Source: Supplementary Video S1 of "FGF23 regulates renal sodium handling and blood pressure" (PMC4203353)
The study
The authors use mutant mice, hormone-injected mice, isolated tubule segments and live kidney slices to test whether FGF23, a bone-derived hormone, plays a part in how the distal renal tubules handle sodium.

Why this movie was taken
It is the hormone-treated half of a pair; the other movie shows a slice given vehicle (PBS). A 300-µm-thick live kidney slice from a 3-month-old wild-type mouse was loaded with the sodium-sensitive dye SBFI (shown in green; the authors read its fluorescence intensity as intracellular sodium level). Recombinant FGF23 (100 ng/ml) was added in vitro at time 0. After 105 min, chlorothiazide (10 µM), a blocker of the sodium-chloride co-transporter NCC, was added; the legend says "chlorothiazide or vehicle", but the main text cites this movie for chlorothiazide. Two-photon imaging, 820 nm excitation, 60–80 µm deep, one image every 30 s; about 4 min are missing after the second addition. The printed clock runs from 0 to 150 min. Single panel; the legend says it shows distal tubules. Scale not given.

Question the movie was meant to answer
Does SBFI fluorescence in distal tubules change over time after FGF23 is added, and does it change after the second addition?

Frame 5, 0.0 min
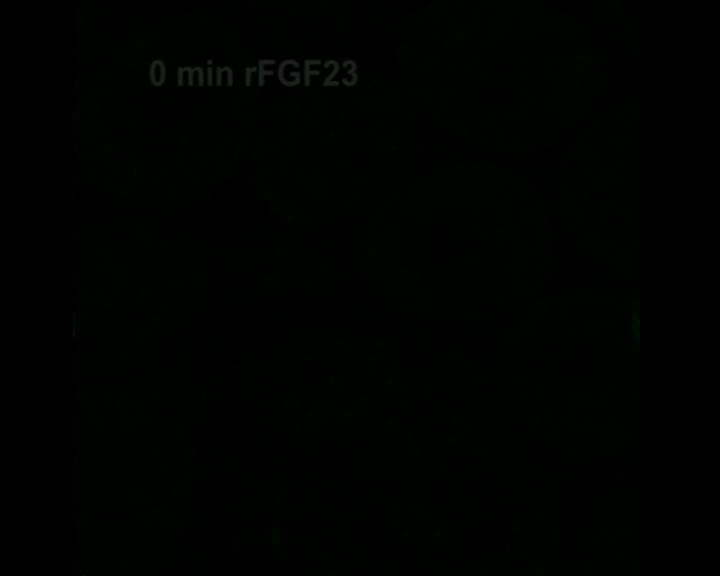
Distal tubule cells in this slice form a one-cell-thick wall that reclaims salt from the forming urine. In the distal convoluted tubule, NCC in the luminal membrane carries sodium and chloride in together, drawn by the low cell sodium that the basolateral Na⁺/K⁺-ATPase maintains. Cell sodium therefore reflects a balance: it rises if entry outpaces pumping, and falls if entry is blocked. These cells also express the FGF23 co-receptor Klotho, so the hormone could act on them directly. FGF23 added to the bath tests this without blood flow, nerves or other organs. Chlorothiazide later asks whether any sodium change depends on NCC.

At time 0 the hormone has only just arrived, so the cells should still be near baseline. SBFI signal is almost absent, with only a few faint specks and no tubule walls or lumens resolved. The printed label is nearly as dark, so the movie is probably fading in, and this darkness cannot be taken as low sodium. Later brightening must be judged from the first fully exposed frames. I follow the authors in reading brighter as more sodium, though in other two-photon work near this wavelength SBFI often dims when it binds sodium.

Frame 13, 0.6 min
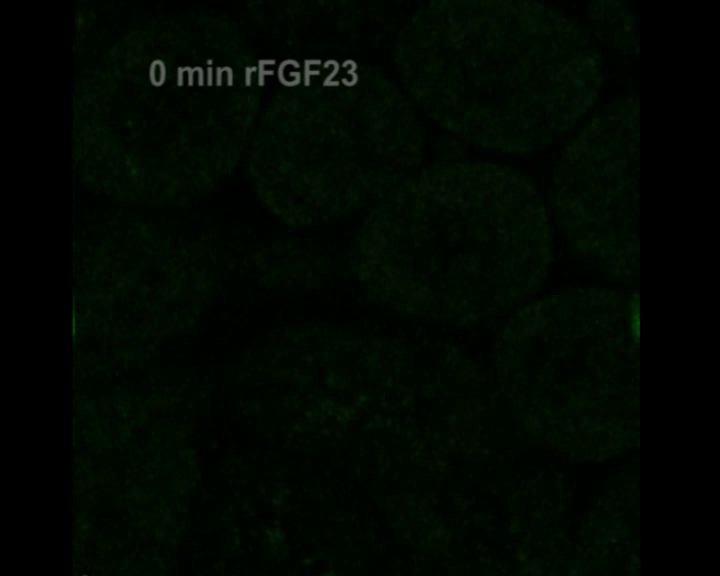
The tubule cells are still at their starting state. The brightening is the movie's fade-in rather than sodium entry, because the printed label brightens together with the tissue and still reads 0 min, which supports the earlier suspicion.

What the fade-in reveals is the anatomy. Tubules cut across their length lie close together as rounded profiles, and their epithelial cells hold faint, fairly even SBFI signal. Some profiles have a darker centre, probably a narrow or collapsed lumen. The dark gaps between tubules are where interstitium and peritubular capillaries run, so the dye sits mainly inside epithelial cells, as it must to report their sodium. The signal is dim in all the profiles, and none stands out as a distinct responder.

An early hormone effect is unlikely anyway: FGF23 must first diffuse 60–80 µm into the slice, probably taking minutes, before it can bind receptors and alter NCC through kinase signalling.

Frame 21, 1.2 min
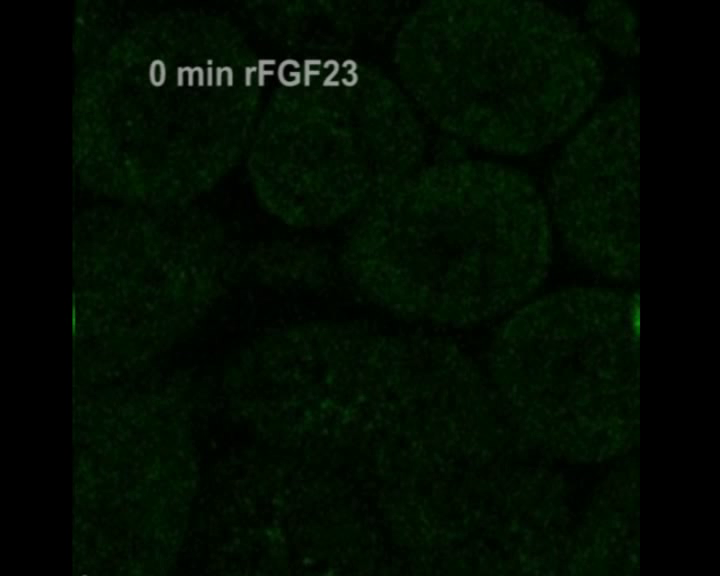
The tubule cells are still at baseline: the clock stays at 0 min and the SBFI signal rises in step with the printed label in every tubule at once, so this is more of the fade-in, not sodium entering cells.

With more of the signal revealed, the epithelium holds dye around the whole circumference of several tubules, while their centres and the interstitial gaps stay darker. That is the pattern expected if the cells keep SBFI inside intact membranes. No cell or tubule pulls ahead of its neighbours.

One larger, less sharply outlined tubule contains a cluster of brighter specks that was already faintly present. These are probably dye trapped in lysosomes or other vesicles, or natural autofluorescence, which two-photon light near 820 nm readily excites in kidney tubules. Such specks may not follow cytosolic sodium, so the diffuse signal of the tubule wall is the better place to look for a hormone effect.

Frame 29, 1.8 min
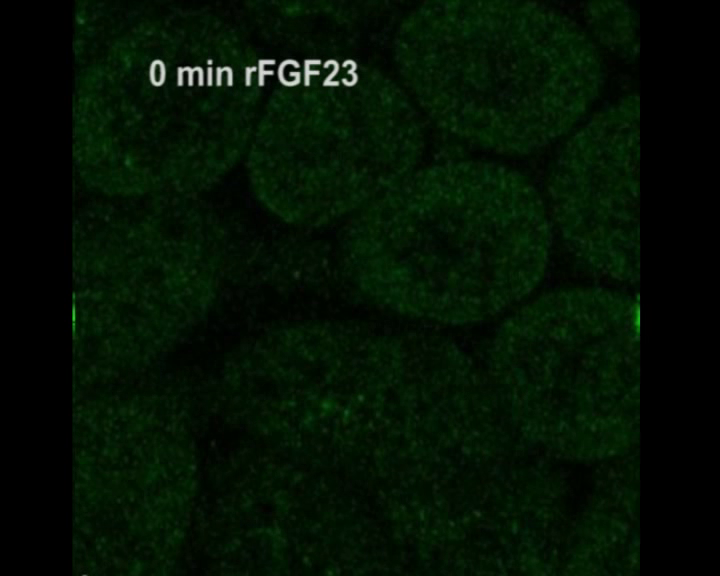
The tubule cells still show no sodium response: the clock remains at 0 min, and SBFI signal rises across all profiles as the label approaches full brightness, so the fade-in explains the change.

What is now clearer is the baseline. The compact, rounded tubules carry somewhat stronger, more even dye signal than the broader tubule with the speck cluster. That difference before any plausible hormone action probably reflects dye loading, depth or tubule segment, and it cannot be read as different sodium levels because a single intensity is not calibrated. Each tubule is therefore best compared with its own start.

One compact tubule keeps a dark centre inside its epithelial ring, probably its lumen. If NCC is active there, sodium would enter the cells from this side and be pumped out at the outer, basolateral side, where bath FGF23 should also arrive.

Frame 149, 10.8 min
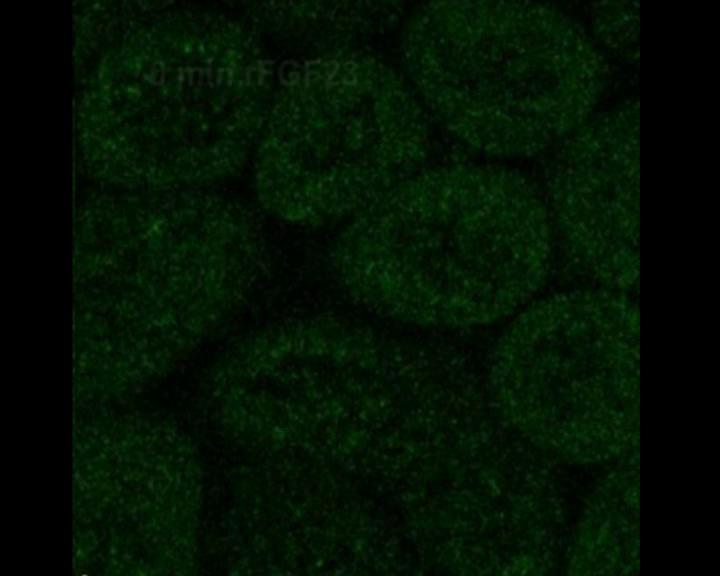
The tubule cells still show no clear sodium response. Diffuse SBFI signal in their walls stays dim and varies about as much between neighbouring moments as over the whole interval, and no tubule brightens ahead of the others. The absence of an early jump fits a hormone that must first diffuse in and then signal to NCC, but the printed label only fades from 0 min, so I can't say exactly how long FGF23 has been acting.

The epithelium's structure is clearer. The compact tubule near the label now shows a curved dark centre, and the broader tubule an elongated one, probably lumens. They could be opening with fluid, or their cells could be shrinking, but tubule outlines and interstitial gaps shift too, so a drifting optical section is likelier. The broader tubule's speck cluster comes and goes, then mostly disappears, which also fits drift and again favours the diffuse wall signal as the sodium readout.

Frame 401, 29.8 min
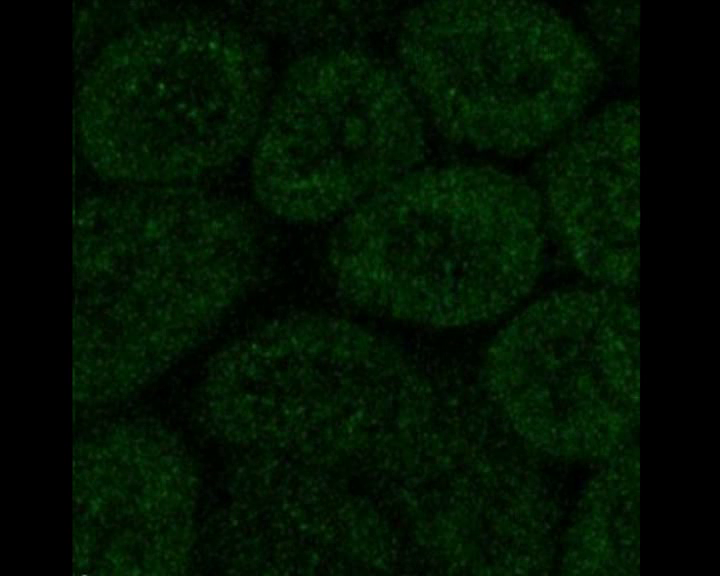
The tubule cells may be starting to gain sodium, though the evidence is still weak. Diffuse SBFI signal in the walls of the compact tubules is unchanged or slightly lower at first, then looks modestly stronger over roughly the last third of the interval, while the interstitial gaps stay dark. That points to dye inside the cells rather than a general rise in background. The broader, deeper-looking profiles change little. A slow onset would fit FGF23 signalling through Klotho and FGF receptors to kinases that activate NCC or send more of it to the luminal membrane, with entry then outpacing the Na⁺/K⁺-ATPase; this movie does not show those steps.

Drift remains a rival explanation: several tubules now have crisper outlines and clearer dark centres, probably lumens, as a changed optical section would give. Specks persist around one such centre, probably vesicles or lysosomes. A continued rise in the walls would favour sodium entry.

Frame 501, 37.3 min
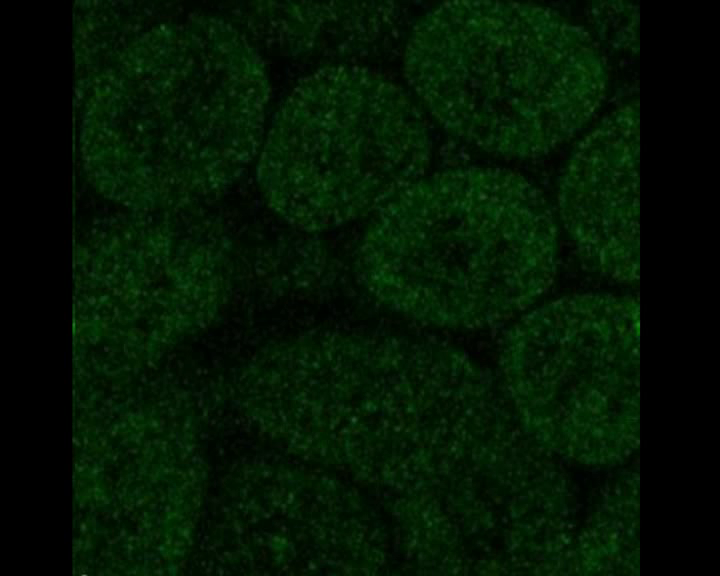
The tubule cells may still be gaining sodium very slowly for most of this interval. SBFI signal in most compact tubule walls creeps up by about 5% between 30 and 36 min, under a flicker nearly as large, while the broader tubules change less. That continues the possible onset I noted earlier, but it is too small to separate from drift of the optical section.

Within the last minute or so the whole tissue changes at once. The compact tubules become rounder and shift, the central specks in one of them are lost, and faint dye-filled tissue appears in what was an empty interstitial gap. Epithelial cells could not reshape several separate tubules this way so quickly, so the optical plane has probably jumped to another depth of the slice, through movement or refocusing.

Walls of the compact tubules look brighter afterward, but different cells, or less tissue above them, could explain that. Any FGF23 effect through NCC is best judged from this new plane onward.

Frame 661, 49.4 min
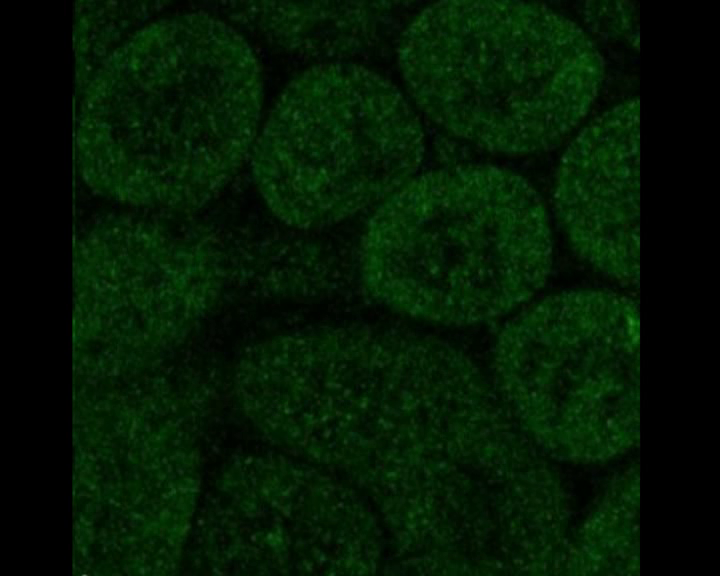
The tubule cells now seem to be gaining sodium slowly and steadily. Once the new plane is reached, diffuse SBFI signal in the compact tubules' walls climbs almost in a straight line, by roughly 10% over the ten minutes or so to 49 min, while the darkest gaps between tubules do not change. This is better evidence than the earlier possible onset, because the same tubules stay recognisable after the plane jump, with only small drift. Their outlines do not shrink noticeably, so cell shrinkage concentrating the dye is an unlikely cause, and bleaching would dim the signal.

The broader tubules brighten too, by less in absolute terms because they start dimmer, so no single cell or tubule is leading. If FGF23 is responsible, the slow, shared rise would fit kinase signalling that gradually raises NCC activity, letting sodium enter slightly faster than the Na⁺/K⁺-ATPase removes it. A slow change of focus or detector gain, or a general decline in pumping in the slice, would look similar. The vehicle slice and chlorothiazide are needed to separate these.

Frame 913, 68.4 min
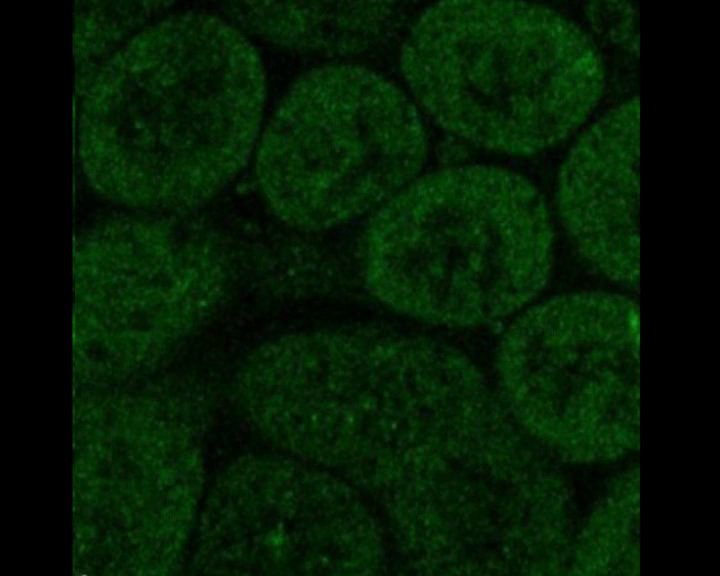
The tubule cells probably continue to gain sodium at the same slow pace. Diffuse SBFI signal in the compact tubules' walls rises by about a tenth between 49 and 68 min without a clear step or pause beyond its flicker, while most interstitial gaps stay dark. The rise is shared by neighbouring tubules, including the broader ones.

A gain this gradual suggests that entry exceeds pumping only slightly. As cell sodium rises, the Na⁺/K⁺-ATPase should pump faster and the gradient driving NCC should weaken, so a new balance is expected eventually, but no levelling is visible yet. NCC also needs salt in the lumen, and a slice has no filtration to replenish it, which may limit the gain.

Dark centres, probably lumens, look more distinct, but tubule outlines keep their size, so there is no sign of marked swelling or shrinkage. A small dye-filled body, possibly interstitial or capillary, becomes visible in one gap from about 62 min, so slight focal drift may add to the brightening.

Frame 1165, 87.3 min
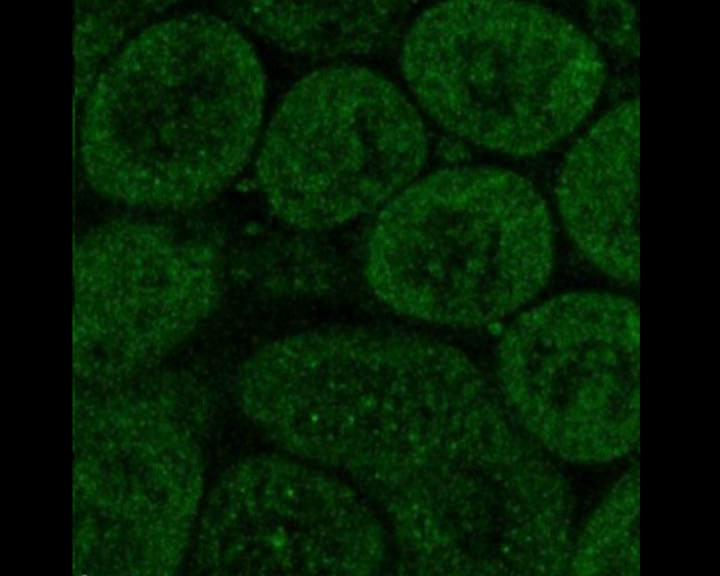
The tubule cells probably keep gaining sodium, again slowly and together. Diffuse SBFI signal in the compact tubules' walls rises by nearly another tenth across the whole interval, in line with the earlier pace, while their outlines keep about the same size. Entry therefore seems to stay just ahead of Na⁺/K⁺-ATPase pumping, with no sign of the swelling expected if pumping had failed outright.

The rise is not cleanly epithelial, though. Small rounded bodies in the gaps, most clearly one wedged between two compact tubules, become more distinct over the same period. These are probably interstitial or capillary cells, or cell fragments, entering focus; specks in the broader tubules also sharpen, so slow focal drift likely contributes.

The broader tubules gain a similar fraction, and no marker identifies NCC-bearing cells here, so a drop in the walls of some tubules but not others after chlorothiazide would be the stronger evidence that NCC supplies the extra sodium.

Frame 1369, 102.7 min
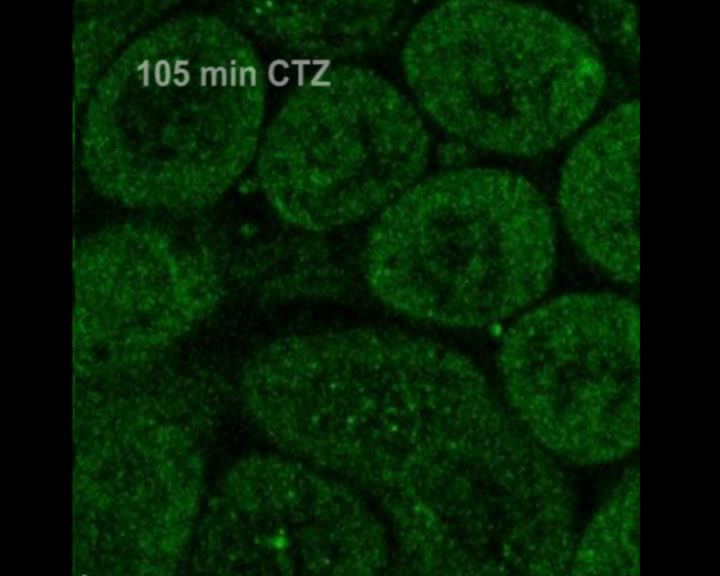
The tubule cells still seem to be gaining sodium as the chlorothiazide label comes up. Diffuse SBFI signal in the compact tubules' walls rises by a further 6-7% between 87 and 103 min, slightly slower than before but without a plateau, and the broader tubules rise as well. Entry has therefore probably not yet been matched by Na⁺/K⁺-ATPase pumping.

Nothing abrupt happens as the printed 105 min CTZ label fades in: wall signal, tubule outlines and the bodies in the gaps carry on as before. The rise is shared by every tubule in view, whatever its segment. That is wider than expected if only NCC-bearing distal convoluted cells responded, so slow dye processing or a drifting gain remain possible alongside sodium entry.

No chlorothiazide effect is visible yet. The drug blocks NCC from its luminal side, so it must first diffuse into the slice and reach the lumen. If NCC is sustaining the extra sodium, continued pumping should then lower cell sodium over minutes; part of that early phase may fall in the recording gap.

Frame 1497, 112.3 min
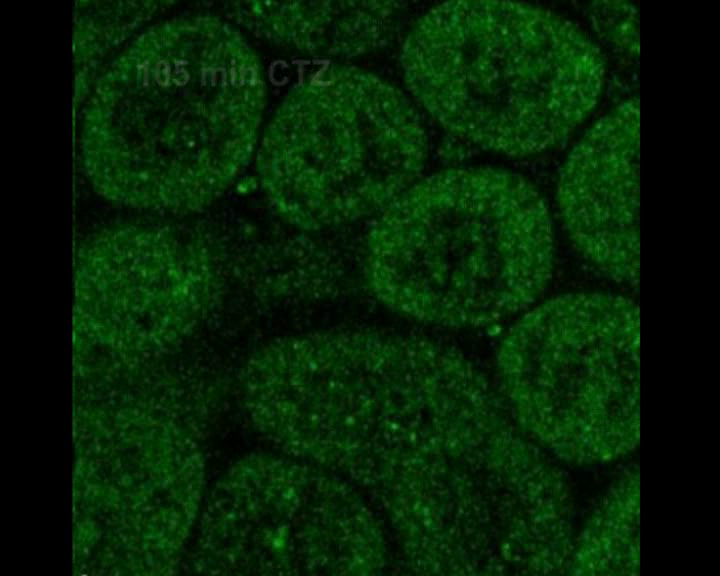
The tubule cells show no fall in sodium yet under the chlorothiazide label. Diffuse SBFI signal keeps climbing at about its earlier pace in most tubules, compact and broad, by a few per cent over the interval; only one large compact tubule's wall levels off. The gaps lighten slightly too and a small body between two compact tubules stays distinct, so focus or image gain may add to the late brightening. Tubule outlines keep their size.

The drug is small and should cross 60–80 µm of tissue within about a minute or so. Reaching luminal NCC is probably the slower step: in the intact kidney, proximal tubule cells secrete thiazides into flowing urine, whereas these lumens look narrow and probably have no flow. If block is merely delayed or partial, a fall could still follow. If the signal stays up, NCC may not be sustaining it. The label marks the addition only roughly, so some of these frames may come from before the drug could act.

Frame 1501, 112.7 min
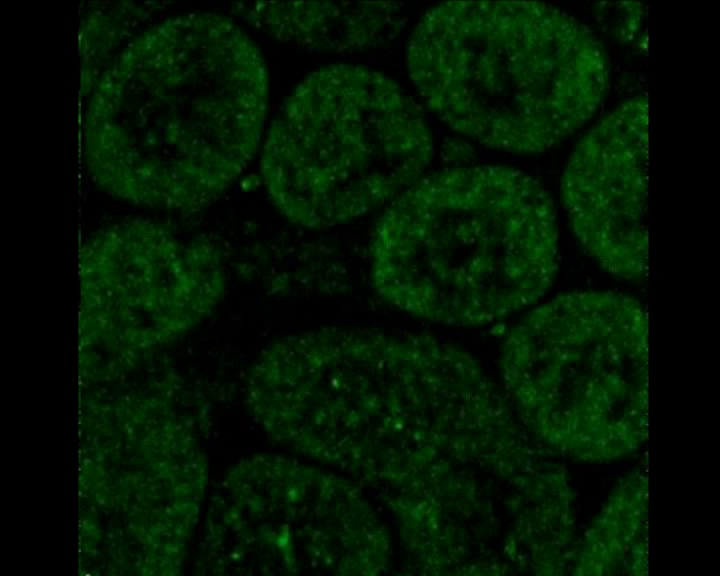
The tubule cells' sodium cannot be compared across this moment, because SBFI signal drops in one step everywhere. Bright compact walls and dimmer broad tubules lose almost the same absolute amount, and the interstitial gaps go fully black. Chlorothiazide blocking NCC should instead lower the signal over minutes, in proportion to the sodium lost and mainly in NCC-bearing cells. A constant amount taken from everything points to a darker background level in a new recording.

This is probably the join across the missing minutes. The picture is shifted sideways as a whole and looks smoother, with dark spots showing better inside the walls, but each tubule keeps nearly the same outline and inner pattern, so the plane is close to the old one. Contrast between bright and dim structures survives to within a few per cent, which leaves room for only a small real fall in cell sodium during the gap.

The equal dimming of broad tubules therefore says nothing for or against NCC. A gradual fall in the walls within this new recording would be the real test.

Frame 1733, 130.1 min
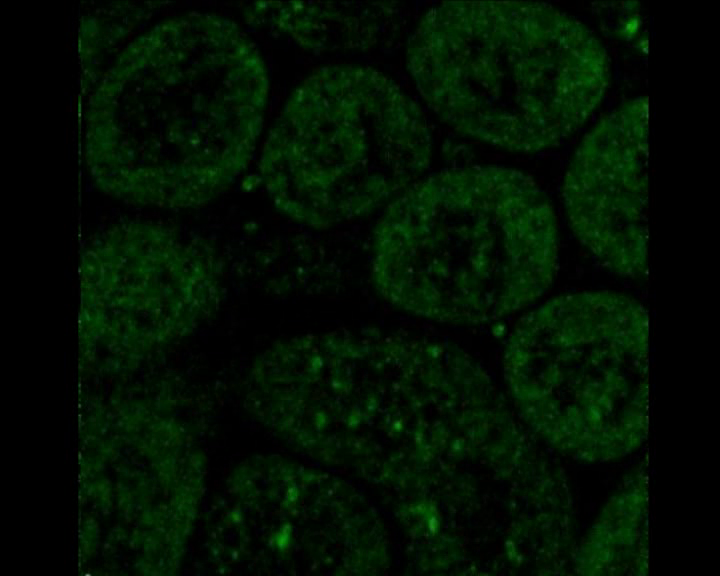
The tubule cells now seem to be losing sodium slowly, the gradual fall within one recording that my last note asked for. Diffuse SBFI signal in the compact tubules' walls declines by about a tenth from 112.7 to 129 min while tubule outlines stay recognisable, so marked swelling is unlikely to be diluting the dye. With NCC blocked, the Na⁺/K⁺-ATPase would keep exporting sodium until reduced entry and pumping balance at a lower level.

The fall is uneven, as an NCC effect should be. Two broader tubules without specks dim about as much as the compact ones, but the two speckled tubules hardly change on average: their specks become more distinct and their cytosol dims only slightly. The small body between two compact tubules also stays about as bright, so a simple loss of laser power or gain does not explain the fall. Slow focal drift, bleaching or dye leak still could, and the segments are not marked.

In the last minute all tubules darken together by the same amount, speckled ones included. That is probably another change in background level, not sodium export.

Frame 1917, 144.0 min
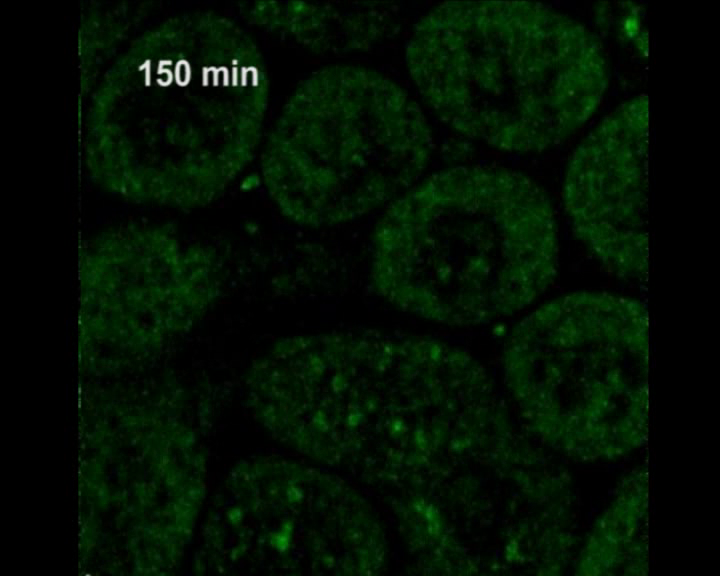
The tubule cells seem to have settled at the lower sodium level. Diffuse SBFI signal in the compact tubules' walls now mostly flickers, so the decline I described to 130 min does not clearly continue. Such a levelling would fit NCC block: as cell sodium falls, the Na⁺/K⁺-ATPase slows until it matches the entry that remains through other routes. It fits steady bleaching or dye leak less well, though the fall was small enough that flicker could hide a slow loss.

Near 137 min every tubule darkens by a similar amount and recovers within about a minute. Cells in separate tubules could hardly empty and refill with sodium together that fast, so the image background itself must jump by this much at times, as it probably did at 130 min.

The printed clock reads 150 min, about 45 min after chlorothiazide. The epithelium still holds dye and shows no gross swelling. Lumen detail keeps changing, probably through small focal shifts. The slow rise and later gradual fall fit FGF23 raising NCC-dependent sodium entry, but this slice alone cannot prove it; the vehicle slice remains essential.

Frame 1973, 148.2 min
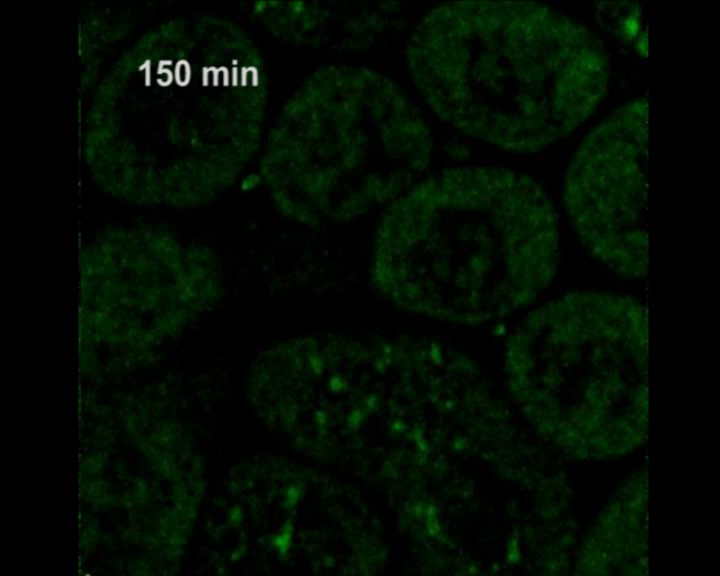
The tubule cells show no further sodium loss that can be trusted here. SBFI signal changes little until about 145 min, then drops in one step within less than a minute and stays flat afterward, with the printed 150 min label still fully bright, so this is not yet a fade-out. Every tubule loses nearly the same absolute amount, as in the brief dip near 137 min. That is the mark of a darker image background, whereas export by the Na⁺/K⁺-ATPase would be slower and would differ between tubules with and without NCC.

The broad tubules look most affected only because the same amount is a larger share of a dim signal. Their specks stand out against the darkened cytosol for the same reason, so neither pattern needs dye leaking from the cells.

No tubule swells grossly. Material inside the dark centres keeps rearranging, probably loose luminal content or small focal shifts.

